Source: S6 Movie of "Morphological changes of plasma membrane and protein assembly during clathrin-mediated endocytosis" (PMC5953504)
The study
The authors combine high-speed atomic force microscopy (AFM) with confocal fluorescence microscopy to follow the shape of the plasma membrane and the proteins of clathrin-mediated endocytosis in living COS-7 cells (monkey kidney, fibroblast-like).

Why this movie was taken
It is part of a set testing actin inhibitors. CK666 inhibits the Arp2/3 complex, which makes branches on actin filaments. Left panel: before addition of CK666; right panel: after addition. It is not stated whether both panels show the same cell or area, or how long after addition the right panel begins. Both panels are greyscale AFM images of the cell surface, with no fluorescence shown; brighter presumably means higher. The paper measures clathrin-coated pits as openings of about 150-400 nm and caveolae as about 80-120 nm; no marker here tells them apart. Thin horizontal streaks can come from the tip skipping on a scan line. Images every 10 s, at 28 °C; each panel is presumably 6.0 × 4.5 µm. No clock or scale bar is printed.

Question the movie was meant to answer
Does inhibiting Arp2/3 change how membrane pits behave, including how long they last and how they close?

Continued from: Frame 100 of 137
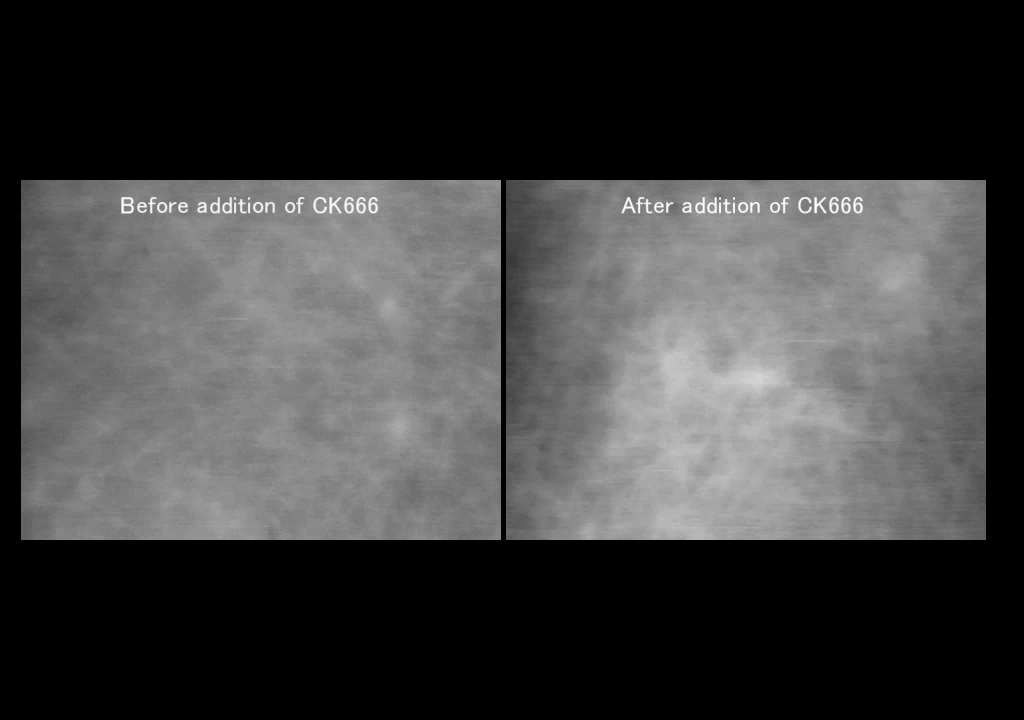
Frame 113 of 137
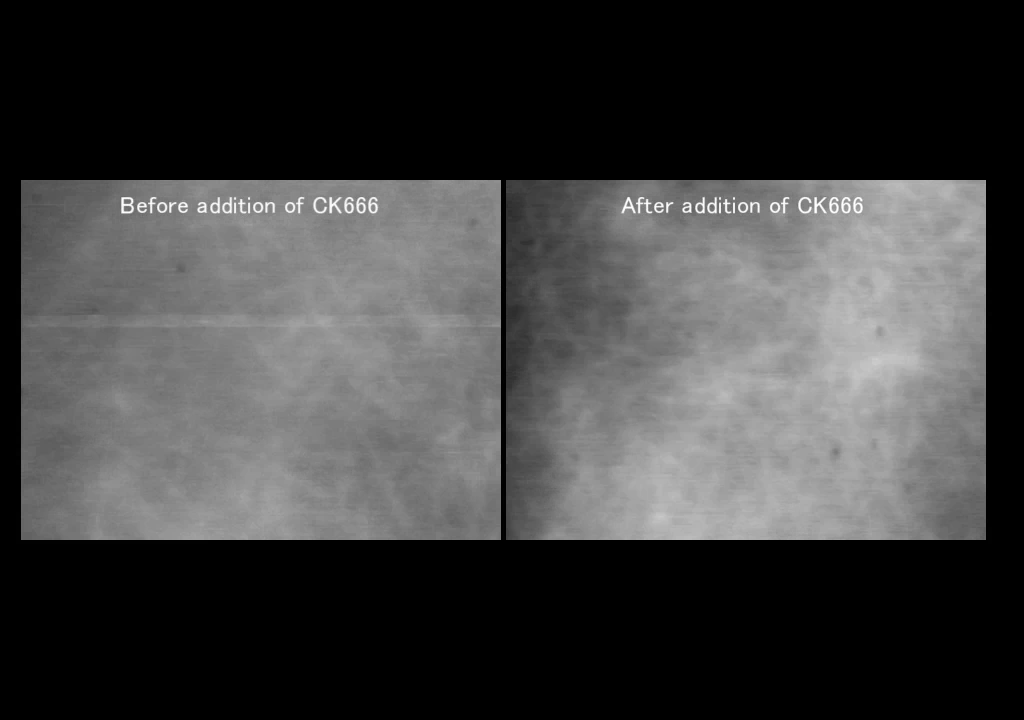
The untreated cell starts new pits after a quiet spell. One is faint by 70 s, another near the edge of the imaged area shows from about 80 s, and a third is clear by 110 s. All three are open at 130 s; the last is the most distinct, about 100-130 nm wide, so it could be a caveola or a young clathrin pit. Both earlier swellings last at least another 80 s, and the older one is still there at the end, over 300 s after it rose. That duration makes cortical actin or an underlying organelle likelier than a brief endocytic cap.

With Arp2/3 inhibited, two pits at the mound's margin open within 20 s, are still there at 40-50 s and are gone by 70 s, without clear caps. The mound loses its sharp peak and spreads into a broad ridge, probably as its support redistributes. On this raised membrane, one pit deepens from a faint dip over about 60 s, and another stays open for at least 40 s. Lifting therefore does not prevent initiation, and pits can mature under CK666, though the closure of these two is still unseen.

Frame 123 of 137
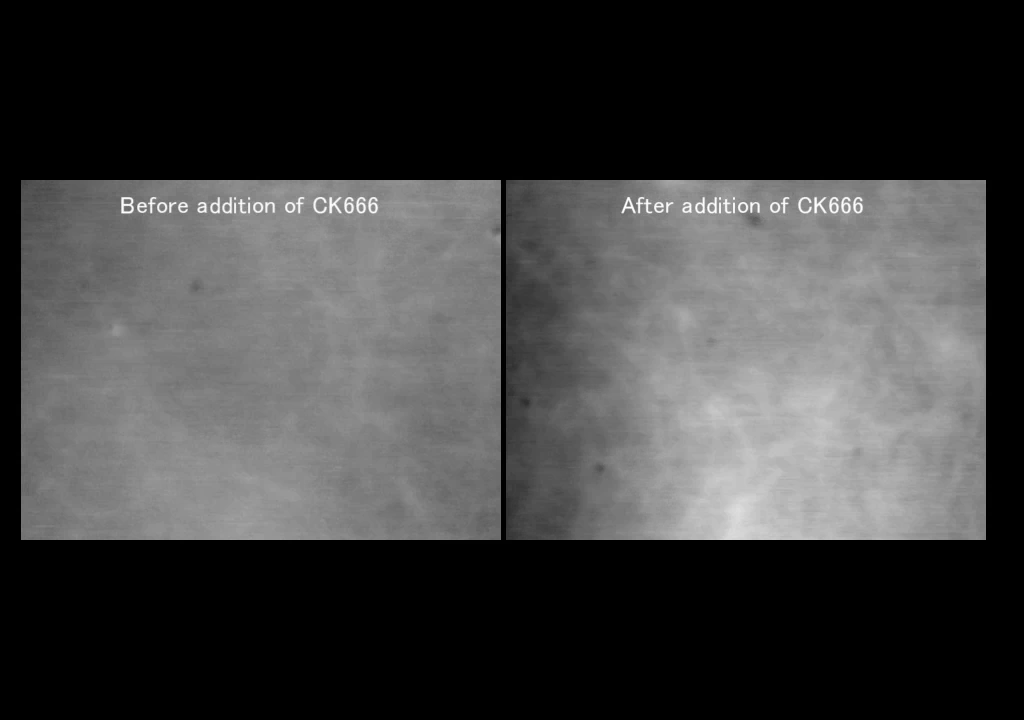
The untreated cell closes two pits with caps. The pit at the margin of the imaged area is open from about 10 to 60 s, with a lip rising on one side as it nears closure; by 70 s a compact swelling about 200 nm wide covers it, and this is flat by 90 s. The fainter of the pits described earlier stays open until 80-90 s, when a lip rises on one side, and a small bump covers it at 100 s. These match the earlier one-sided, short-lived closures, probably driven by actin. Its more distinct neighbour stays open throughout, so it may be a maturing clathrin pit, as does another pit that drifts out toward the opposite edge.

With Arp2/3 inhibited, two pits are lost within 20 s. Two others deepen and then disappear, one by 60-70 s and the other between 70 and 80 s; none leaves a clear cap. A small bump elsewhere lasts about a minute with no pit before it, so it is probably cortical. New pits open and persist, one for about 90 s. This supports continued initiation and weaker capping under CK666, although the rearranging mesh could hide caps.

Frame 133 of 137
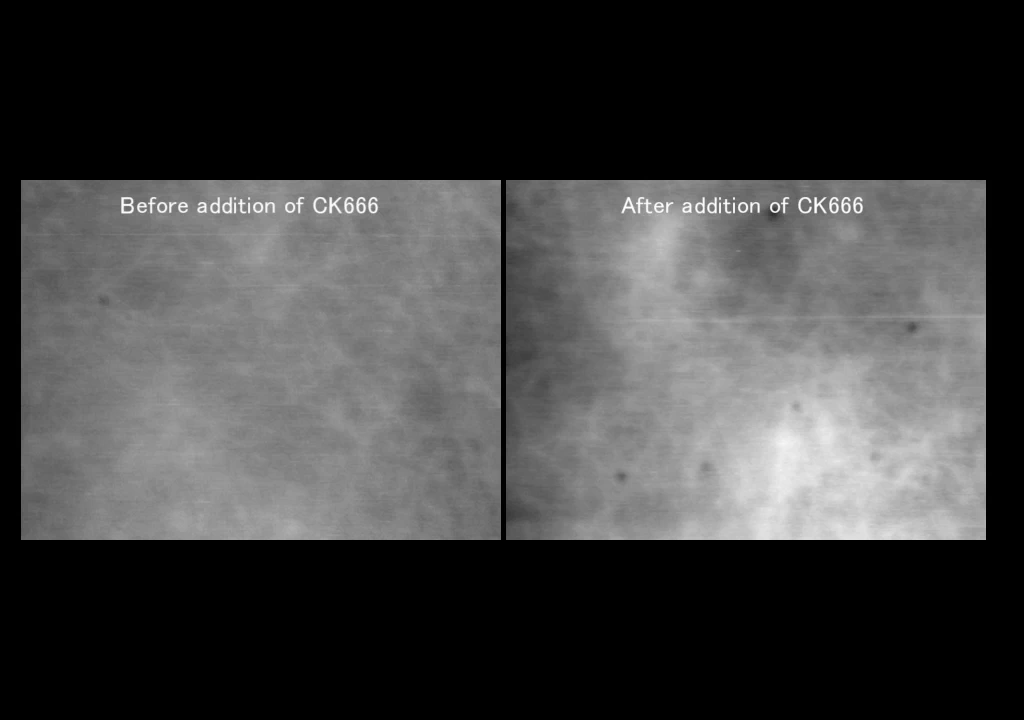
The untreated cell completes the closure of its longer-lived pit with a cap. The cap over its neighbour peaks at 10 s and flattens by 20-30 s, while this pit stays open to about 80 s, making its total lifetime about 210 s and favouring a clathrin pit. A lip rises on one side at 70-80 s, at 90 s a compact swelling about 250 nm wide covers the mouth, and by 100 s both are gone. This cap lasted no more than about 20 s, so a one-sided push, probably by branched actin, can be over almost as soon as the mouth is shut. A fainter pit nearby persists and becomes clearer.

With Arp2/3 inhibited, a pit beside the mound deepens steadily from a faint dip over about 70 s, so invagination can progress under CK666. Two other pits disappear within 10 s each, without visible caps. At two more drift-corrected sites, a deep pit vanishes and an opening is back within 20-40 s, and it then becomes as deep as before. This suggests reversible closure or repeated initiation at hotspots, so an uncapped loss need not be a scission. The mound rises again into ridges late on, showing continued cortical or organelle movement.

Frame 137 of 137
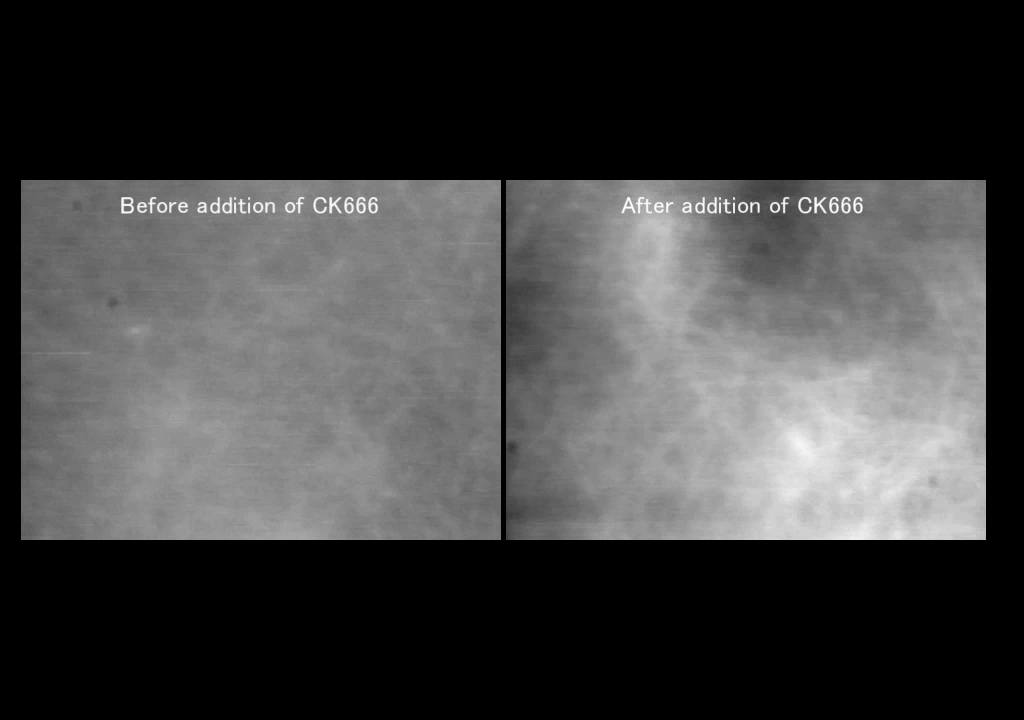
The untreated cell raises a compact swelling about 200 nm wide some 450 nm from its remaining pit. It appears by 20 s, is strongest at 30 s and is fading by 40 s. It lies about 1 µm from the pit that closed last, so it is not a late cap over that site; no pit is resolved beneath it, and a small cortical actin burst is likelier. The remaining pit stays open, and a faint new one appears.

With Arp2/3 inhibited, two distinct pits vanish within the first 10 s, and three more, all deep, are lost together in the last 10 s, with no clear caps. Such synchrony suggests a shared change in cortex, tension or tip contact rather than independent scissions; the mesh and ridges stay visible, so it is not simply a blank image. A nearby faint dip nevertheless becomes distinct as the last three vanish, so pit formation continues.

Overall, clear caps are the rule on the untreated membrane and the exception under CK666, fitting a role for Arp2/3-made branches in closing pits; in COS-7 cells imaged the same way, CK666 also made such bulges much rarer [PMC10393992]. The moving mound and unmatched areas still limit the comparison.

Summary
Clathrin-coated pits bend the membrane inward until dynamin cuts the neck; branched actin made by Arp2/3 can assist closure. AFM shows only the outer surface, so proteins and scission are inferred.

Over 1,360 s, the untreated cell repeatedly opened pits, mostly held them for 100-290 s and covered nearly all of them with a compact swelling that usually flattened within about 30 s. Of 13 pits followed to closure, 12 were capped, the first by 30 s and the last at about 1,310 s. Several closed from one side, a lip rising 10-30 s before the mouth was covered. The longest-lived was open for nearly 290 s, widened, became shallower and was capped at 740 s. No pit reopened at a capped site. A few swellings rose with no pit and one lasted over 300 s, so a swelling alone does not mark endocytosis.

With CK666, pits opened often and deepened. Three were replaced by clear small bumps before about 400 s; after that, about 30 openings were lost without a clear cap, mostly within 10 s from near full depth. At six sites an opening returned within about 20-50 s. Broad mounds rose and fell, becoming ridged by 850 s and spreading by 1,120 s, probably from cortical or organelle movement.

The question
Yes in part. Pits open, deepen and vanish under CK666, so these steps do not visibly require full Arp2/3 activity. What changes is closing: from 12 of 13 closures capped to three clear caps in about 40 openings, and from lasting closure to openings that sometimes return. Work on COS-7 cells found the same direction, with one-sided bulges falling from about 70% to about 20% of closures under CK666 and new pits becoming more frequent [PMC10393992]. Single openings were also shorter, typically about 70 s against about 125 s. That need not mean shorter-lived coats: in human stem cells CK666 slightly lengthened endocytic lifetimes [PMC9217951], and a coat could outlast several openings. Limits remain: pit types are unknown, areas may differ, mounds could hide weak caps (860-1,360 s), each condition is one movie, and inhibition is not measured.

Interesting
1. In the untreated cell, many pits close after one lip rises (near 130, 310, 540, 730, 830, 1,180, 1,200 and 1,300 s). Arp2/3 and N-WASP sit on one side of mammalian endocytic sites [PMC9217951], so actin may assemble asymmetrically here too. Sure of the shape, moderately sure of the cause. Test: AFM with fluorescent clathrin, Arp2/3 and actin, comparing the lip with the actin side, and scanning in the reverse direction to exclude tip effects.

2. Under CK666, pits vanish abruptly and reopen at the same sites (near 520-570, 700-740, 720-740, 790-800, 1,240-1,260 and 1,250-1,280 s), and groups vanish together (720, 1,130, 1,330 and 1,360 s). Without a branched-actin push, closure may be reversible; hotspots or shared tension changes could also explain it. Moderately sure of reopening, unsure of the cause, since tip contact could contribute. Test: follow clathrin and a pH-based scission assay during reopening while measuring tension and varying tip force.

3. Under CK666, mounds about 1 µm or wider repeatedly rise and subside, forming ridges. Contractile or formin-built cortex, or organelles, could push from below. Sure of the motion, unsure of the source or any drug effect, because broad mounds also appear in another movie of this set taken without inhibitor. Test: image actin, myosin II and organelles before and after CK666 in one area, with myosin or formin inhibitors and vehicle controls.

